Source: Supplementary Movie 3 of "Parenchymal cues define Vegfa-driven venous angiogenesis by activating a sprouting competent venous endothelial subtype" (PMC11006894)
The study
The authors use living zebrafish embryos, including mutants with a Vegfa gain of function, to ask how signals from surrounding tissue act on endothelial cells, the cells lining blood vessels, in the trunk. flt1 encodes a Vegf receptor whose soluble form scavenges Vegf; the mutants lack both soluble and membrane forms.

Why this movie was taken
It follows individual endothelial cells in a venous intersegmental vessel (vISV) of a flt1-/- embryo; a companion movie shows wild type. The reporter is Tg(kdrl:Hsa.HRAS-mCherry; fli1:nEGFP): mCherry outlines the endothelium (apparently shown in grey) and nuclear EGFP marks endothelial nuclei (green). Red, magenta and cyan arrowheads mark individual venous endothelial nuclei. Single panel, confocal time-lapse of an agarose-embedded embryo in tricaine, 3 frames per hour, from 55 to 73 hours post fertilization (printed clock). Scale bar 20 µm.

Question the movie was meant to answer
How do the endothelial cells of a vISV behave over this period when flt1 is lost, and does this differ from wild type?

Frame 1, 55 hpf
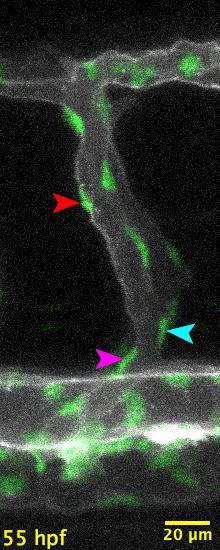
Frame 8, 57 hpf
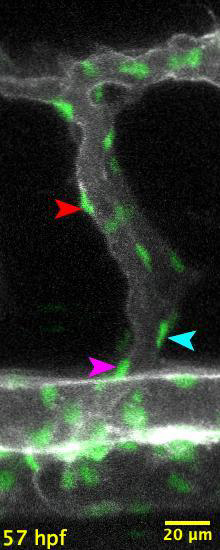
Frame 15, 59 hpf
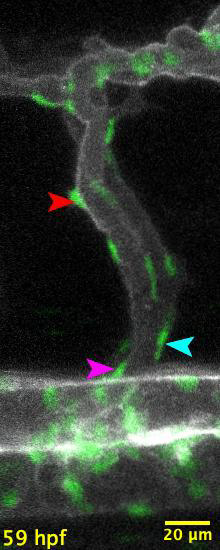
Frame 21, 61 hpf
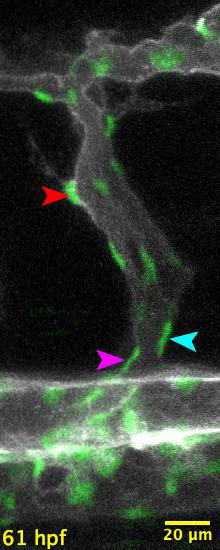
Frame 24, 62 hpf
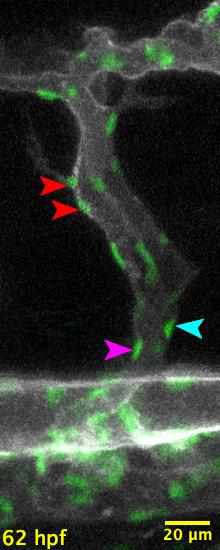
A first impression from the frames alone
The internal lengthwise edge carries its own nuclei, so it may be a true septum or the shared wall of two tubes. Seen: the inner mCherry edge is faint at 55 hpf and sharp from about 63 hpf. Elongated nuclei lie on it and parallel to it, in the middle of the vessel rather than at its sides (for example frames 38-56), and some rise along it. Its upper part runs toward the gap at the DLAV. Inference: nuclei aligned on the edge favour an endothelial partition over a membrane fold, and edge and gap may be one structure: two limbs with separate DLAV entries, either incompletely fused or splitting. If so, some nuclei called venous may belong to a second limb. Nuclei on the front or back wall in projection could mimic this.

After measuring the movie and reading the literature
Inner line: probably two overlapping vessels, not septum
In this one mutant vessel, the line with nuclei down its middle is best explained by two normal-width vessels lying one behind the other, probably from the two sides of the fish, flattened into one picture.

What cannot be tested comes first: there is no z-stack, side label, junction label or flow signal, so depth and body side remain inference, for one vessel in one movie.

The inner edge is real. It is present in 8 of 8 time windows at x=124-129 at y=225, and elongated nuclei lie on it. In frames 38-56 nuclei form three lines across the width, at the left wall, the edge and the right wall, and not one central group; in frames 1-19 this pattern is not distinct.

Is it one wall, or two walls coinciding? The images are maximum intensity projections, so walls at different depths are laid on one another. Followed ventrally, the line turns right and reaches the right side of the outline by y=305 in 8 of 8 windows. A second inner edge parting from it is resolved in 5 of 8, and followed over adjacent rows only in the last two. Background-corrected pictures then look like two crossing tubes, with a sharp and a faint root over the aorta. Each half is about 9-11 um wide, about the width of the one wild-type vessel measured, and the right-hand tube has its own pointed bend, as the wild-type vessel has.

Some measurements weaken this. Four or more edges also appear in 15 of 88 wild-type rows, against 38 of 72 here, so edge counting alone is no proof. Right-hand nuclei are about three times dimmer, which fits greater depth, but they are equally sharp, and mid-vessel mCherry is equally bright on both sides.

Movie 4, in the same mutant with artery and vein colours, shows that two overlapping vessels give this appearance: similar inner lines dorsally, then one tube towards the aorta and one towards the cardinal vein. A second overlapping vessel is clear in 2 of 4 other movies.

The best reading is two separate tubes in projection (about 88%), the second probably from the other body side (about 82%). The first reader's two-tube idea, and the worry that some nuclei belong to the second tube, are supported; septum, fusion and splitting are not. The paper shows this vessel in Suppl. Fig. 9a without comment. The nearest paper opened, PMC6737902, covers paired ISVs and three-way connections, so nothing biological is new. Caution: near the crossing, the owner of a marked nucleus cannot be read from the projection. Whether this touches the paper's cell counts is untested. Stack cross-sections at y=225 and y=290 would settle it.

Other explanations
1. Endothelial septum in one lumen. For: nuclei on the line; line parallel to the walls; a septum could also run obliquely into the right wall, so that course alone does not exclude it. Against: second inner edge (5 of 8 windows), two roots, each half a full WT width. About 4%. 
2. Two same-side limbs, fusing or splitting (duplicated ISV or persisting three-way connection). For: two tubes, changing DLAV gap; equal mCherry brightness would fit equal depth. Against: no joining or separation seen; line stays at x=124-129 at y=225. About 6%. 
3. One wide vein with a fold or with nuclei on its front or back wall. For: a nucleus crosses the face of the near tube in frames 7-10. Against: does not predict a second crossing outline and root. About 6%. 
4. Display or bleaching artefact. Against: line present in 8 of 8 windows at one position. Under 1%. Remainder of the two-tube probability is the contralateral reading.

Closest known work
Nearest opened: PMC6737902 (passages). Same: trunk ISVs on both body sides; contralateral identity only weakly predicted; three-way DA-ISV-PCV connections common. Differs: the passages read do not treat overlap in projection. Nothing biological is left as new, only a caution for reading this movie. 
PMC10706262 (passages): pillars and meshes in the caudal vein plexus, occasional splitting of narrow meshes. Differs: plexus, not an ISV, and short pillars. 
PMC5234075 (passages): venous sprouting in flt1 mutants; matched passages do not mention septa. 
PMC8175082 and PMC6294260: listing only, not opened.

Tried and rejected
Automatic profile: unstable widths because arrowheads and sprouts passed the threshold; replaced by checks. In a check, peaks left of about x=115 from y=313 down are arrowhead and rows below about 377 are aorta; not used. Simple count of rows with four or more peaks: 38 of 72 against 15 of 88 in WT, too noisy to be proof alone. Depth cues: nuclear sharpness 0.25 vs 0.25 and mid-vessel mCherry 39-40 vs 37-38, both without difference. Automatic nuclear counts (mean 11.3 main, 5.2 WT) miss nuclei in both movies. Parallax from dorsal widening considered, but the outer limits are confounded by arrowheads and sprouts. Four literature searches found no ISV septum.

